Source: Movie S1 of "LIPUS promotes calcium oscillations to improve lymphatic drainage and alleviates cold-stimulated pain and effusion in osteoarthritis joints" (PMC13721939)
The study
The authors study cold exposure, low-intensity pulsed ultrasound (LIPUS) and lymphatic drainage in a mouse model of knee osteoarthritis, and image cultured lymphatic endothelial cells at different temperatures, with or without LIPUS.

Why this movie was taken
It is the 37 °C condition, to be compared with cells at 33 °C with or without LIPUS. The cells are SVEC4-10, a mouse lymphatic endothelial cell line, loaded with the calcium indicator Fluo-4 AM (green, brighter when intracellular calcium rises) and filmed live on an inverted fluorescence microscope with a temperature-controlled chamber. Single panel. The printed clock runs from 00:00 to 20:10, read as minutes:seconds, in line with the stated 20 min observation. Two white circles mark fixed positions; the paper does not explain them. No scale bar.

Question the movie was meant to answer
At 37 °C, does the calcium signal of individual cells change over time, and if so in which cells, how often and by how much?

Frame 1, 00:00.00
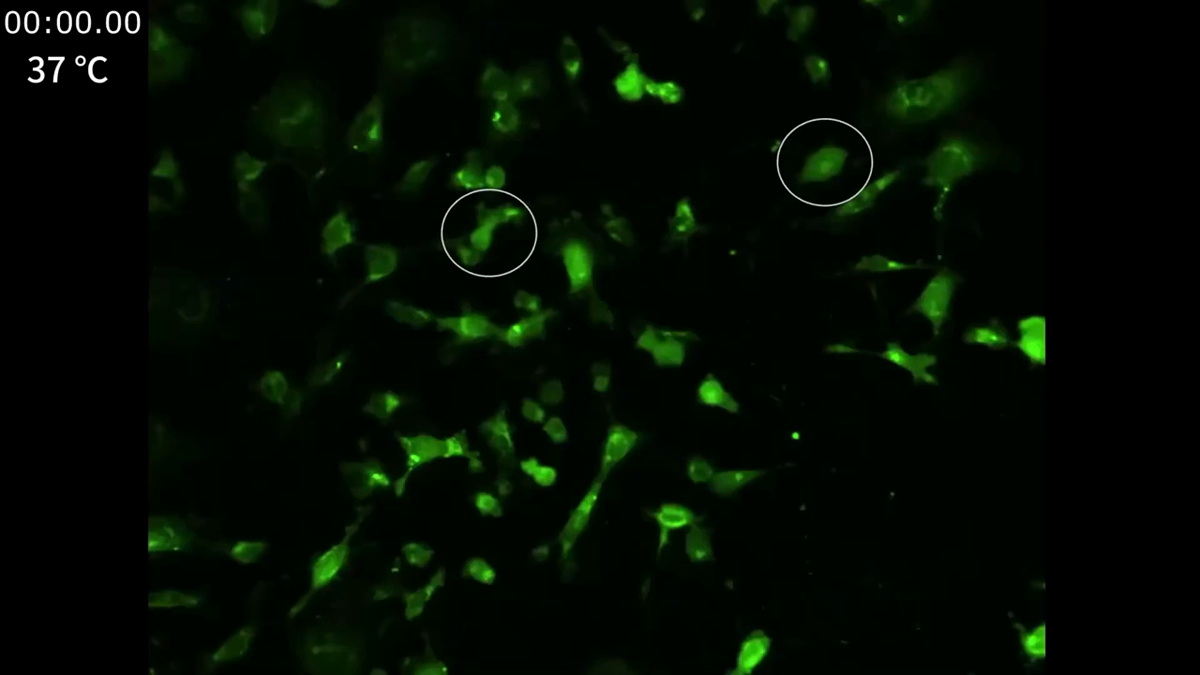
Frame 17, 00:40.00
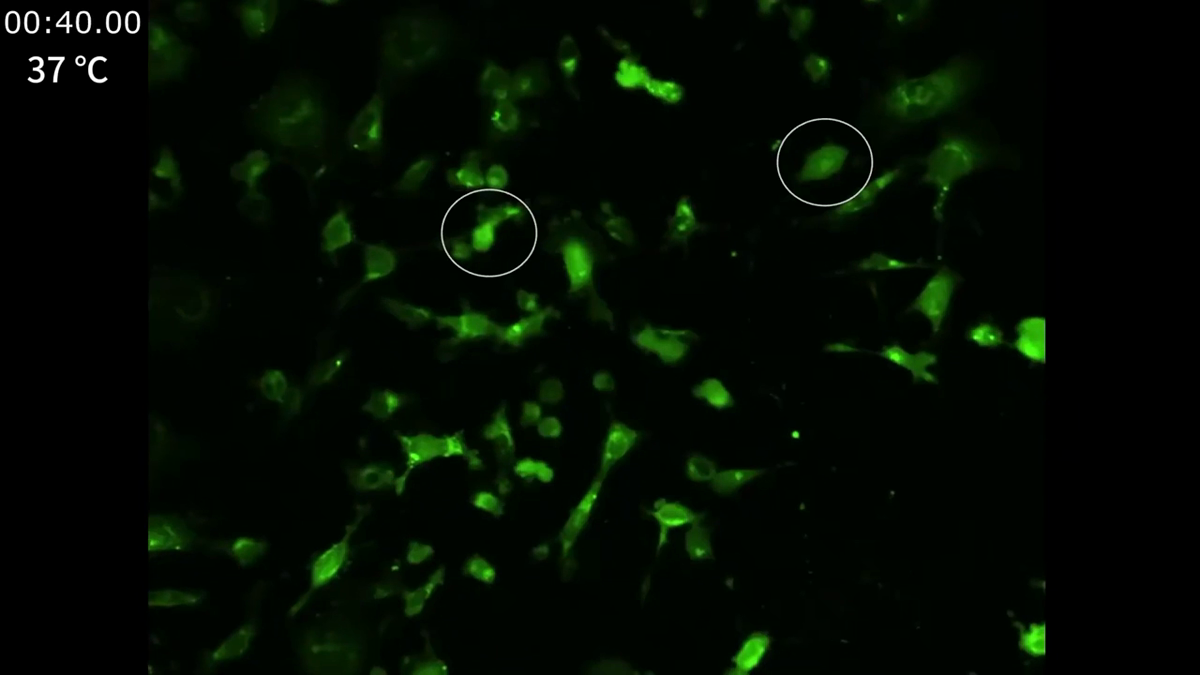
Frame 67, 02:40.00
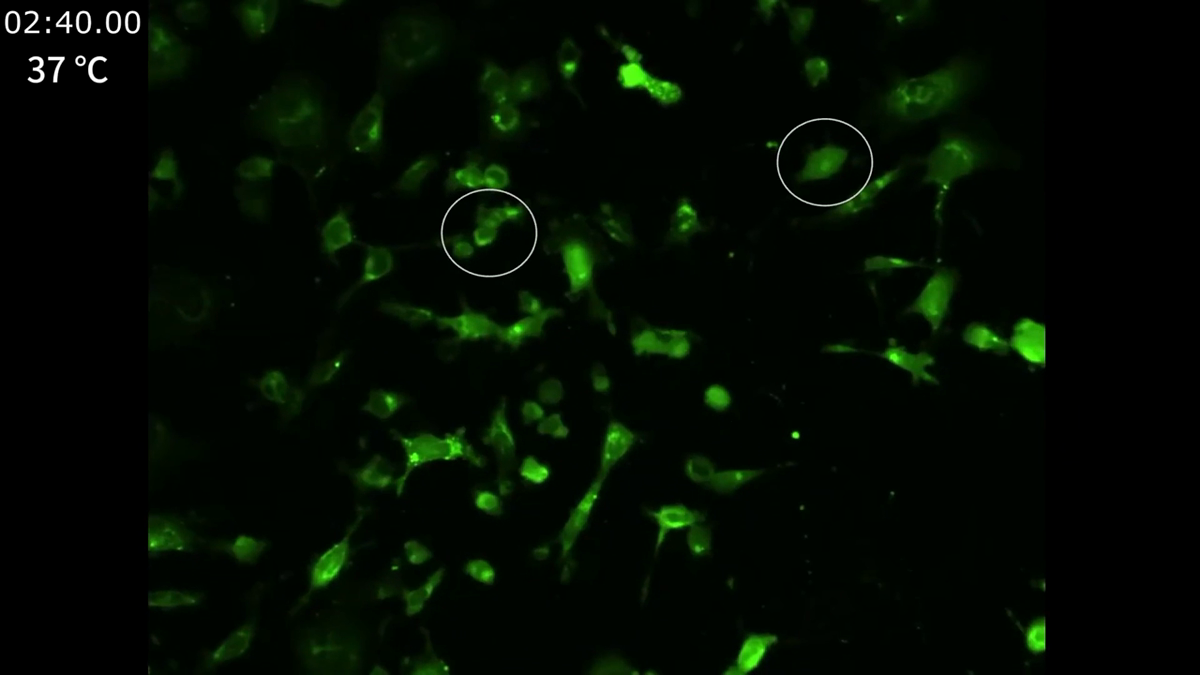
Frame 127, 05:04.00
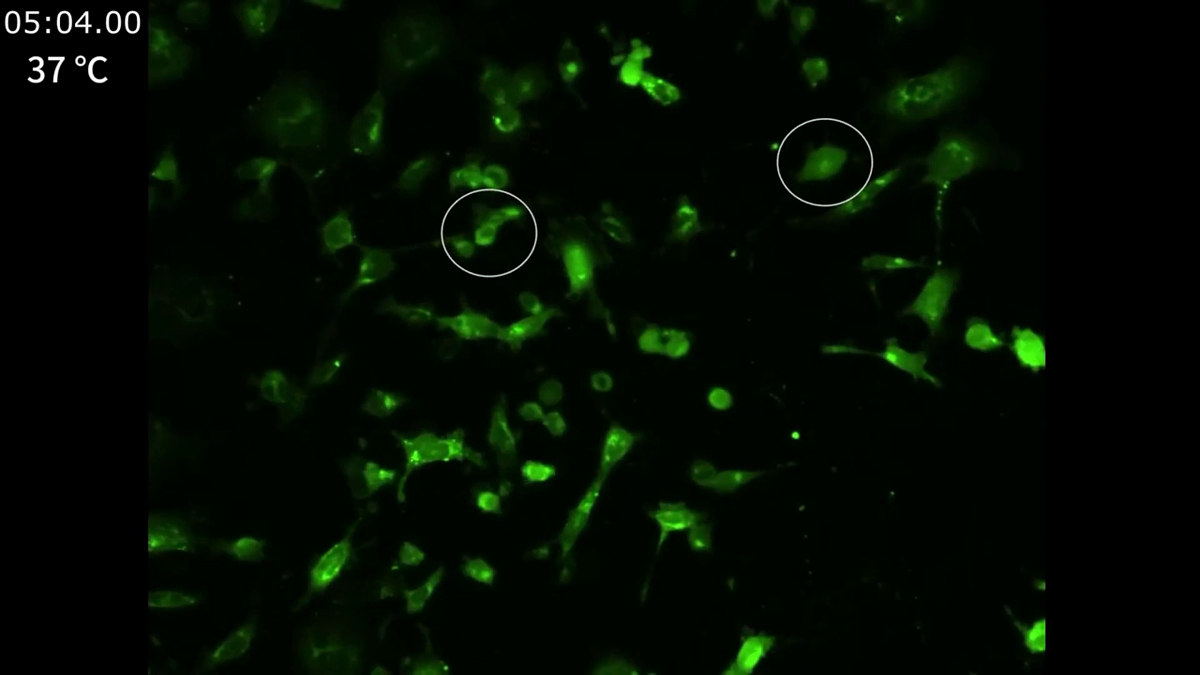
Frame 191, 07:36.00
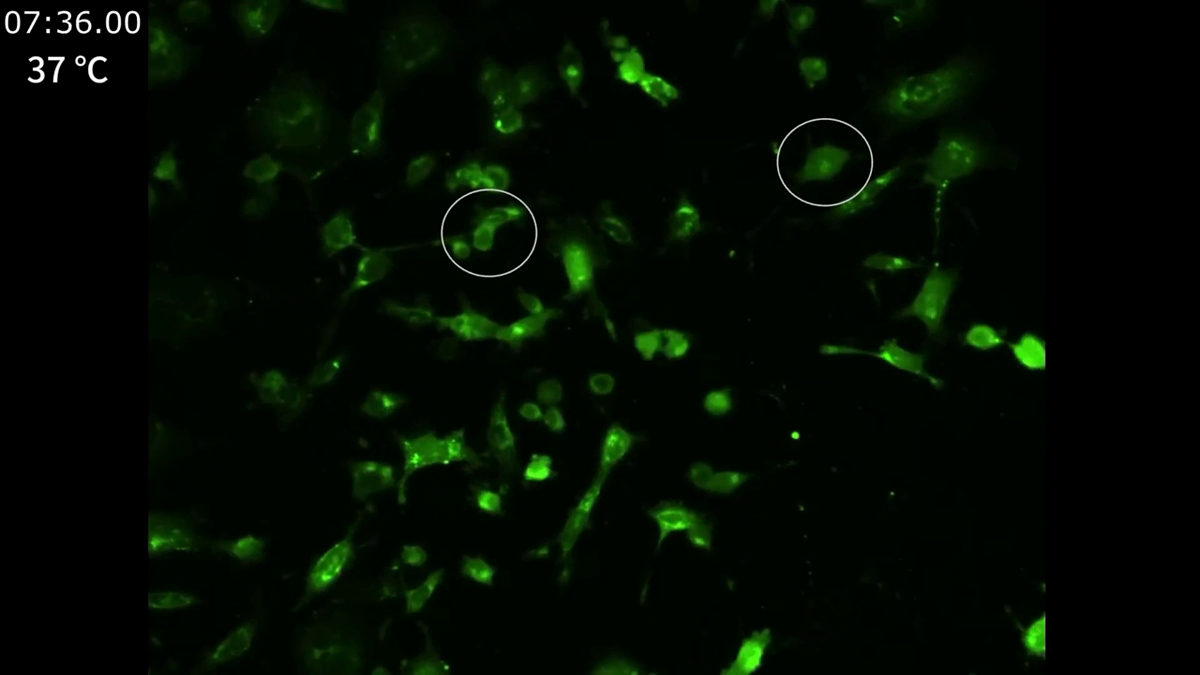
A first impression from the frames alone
Early calcium rises in four separated cells cluster within about a minute. Seen in frames and notes: the upper-cluster cell is raised from 02:40, the left-circled cell jumps at 02:56, and both the linked cell and the compact blebbing cell are high at 03:20. No comparable rise is noted between about 05:04 and 08:56. Inference: activity judged asynchronous one cell at a time may share a weak field cue that recruits only excitable cells. Candidates are released ATP, medium movement, a heater cycle, or the start of illumination. Most cells and the steady bright particle do not follow, so a lamp change is unlikely. Chance remains possible with so few events.

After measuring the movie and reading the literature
Four early cell brightenings; shared cause not shown
In one film of lymphatic vessel cells at 37 °C, 4 of 78 measured cells begin to brighten within four successive pictures early on, but only two are clear calcium rises, and the film cannot tell a shared trigger from a generally busier start.

The film cannot settle whether the early rises share a cause, because the fair test is too weak for four cells. What can be said is as follows.

The picture changes only about every 24 s although the clock ticks every 8 s, giving about 51-52 images. In four of these, 02:40 to 03:52, exactly 4 of 78 measured regions begin to rise, and they are the four the first reader named; at the paper's 25% threshold it is 2 of 78. The left-circled cell spikes to 1.64 times its median at 02:56, and also peaks at 00:40 and 04:08. The linked cell's nuclear area climbs to a peak at 03:20, starting before its neighbour's spike. Those two are clear calcium rises. The lobed and compact cells rise only about 1.2-fold, change shape and contain saturated pixels. Drift and lamp steps do not explain the rises.

Is the grouping unusual? Shuffling each cell over the whole film says yes on integrated light (p about 0.000-0.004) and at three of five thresholds on the area-resistant core. But activity is heavily concentrated in the first half, for example 14 onsets against 2, and that alone breaks a whole-film shuffle. Restricting core shuffles to the first 16 images removes significance (p 0.31-0.81), while integrated light in that period stays below 0.05 at three of five settings, a result against my reading. At lower thresholds the tightest window is the very start of the film, not 02:40. Planted controls show that the early core test finds eight synchronous cells in every run but four in at most 15 of 30. Its null result is therefore weak.

None of the four other movies shows an early cluster. One, Saline, shows a significant late cluster that coincides with a sharpness jump, probably focus, so the shuffle test can be fooled. There is no second untreated 37 °C field.

I favour ordinary separate activity that is busier at the start, plus shape change (about 65%), over a weak shared cue (about 17%) or contact coupling of one pair (about 8%). Why the start is busy is untested: no blockers, temperature log or pre-recording exist.

The paper reports these oscillations but I found no between-cell timing. Fig. 5 could not be viewed; Fig. S7 holds no calcium traces. The nearest opened paper describes spontaneous chondrocyte oscillations as asynchronous. Only an unproven coincidence is left as new.

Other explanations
1. Weak field cue (ATP, medium movement, heater) to a few cells: about 17%. For: whole-movie clustering and early integrated-signal tests; four onsets in four images. Against: early core tests null, though weak for four cells; the linked cell was already rising; the earlier and later left-circled peaks do not recruit all the same cells; no early cluster in four other movies. No blocker or log.
2. Contact coupling of the left-circled and linked cells: about 8%, and would explain only 2 of 4 cells. For: thin process, 02:56 then 03:20, slight co-rise at 00:40. Against: linked cell ramps from 02:08; at 04:08 one peaks while the other falls.
3. Lamp, focus, drift or codec: about 5%. Against: a check and steady particle. For: the Saline movie shows such a step can make the same test significant; images are held about 24 s.
4. Other or mixed causes: about 5%.
A settling effect of handling, temperature or light could be why the start is busy; it is part of the best explanation and was not tested. It would also be compatible with rival 1.

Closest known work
Nearest: PMC12021083 (opened, keyword passages), with the same LIPUS settings style and eight-cell traces; untreated inflammatory chondrocytes showed 'asynchronous spontaneous calcium oscillations'. Same: unsynchronised cell-by-cell activity. Differs: chondrocytes; no early-cluster test in the passages read. Left as new: only an unproven early coincidence in lymphatic endothelial cells.
PMC6409003 (opened, keyword passages): oscillations in wounded corneal endothelium, possibly from ATP released by dying cells. Same: candidate cue. Differs: wound, monolayer.
PMC4385995 (opened, keyword passages): flow-driven calcium in human lymphatic endothelial cells, heterogeneous response expected. Differs: imposed flow.
PMC3187810 (abstract opening only): low ATP and spontaneous calcium in bladder myofibroblasts; a lead only.

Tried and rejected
First segmentation traces were dominated by moving cells and borders. Four-cell test: p 0.019 on means, 0.15 on totals, chosen post hoc. Early positive control in a check (20 of 20 with 4 planted cells) planted events on top of the existing cluster, so it overstated power; a check replaced it. Whole-movie positive control: 30 of 30 at all sizes, but this test cannot separate a cue from a busy start. Saline late cluster survives division by the global median (p 0.0) yet coincides with a sharpness step of 3.15 to 3.32; a focus cause is inferred. Integrated-fluorescence clustering in other movies gave p 0.90, 0.14, 0.48, 1.00. The update detector missed images in mmc10, mmc12 and mmc13 or mis-split them, so those were resampled at about 21-24 s.

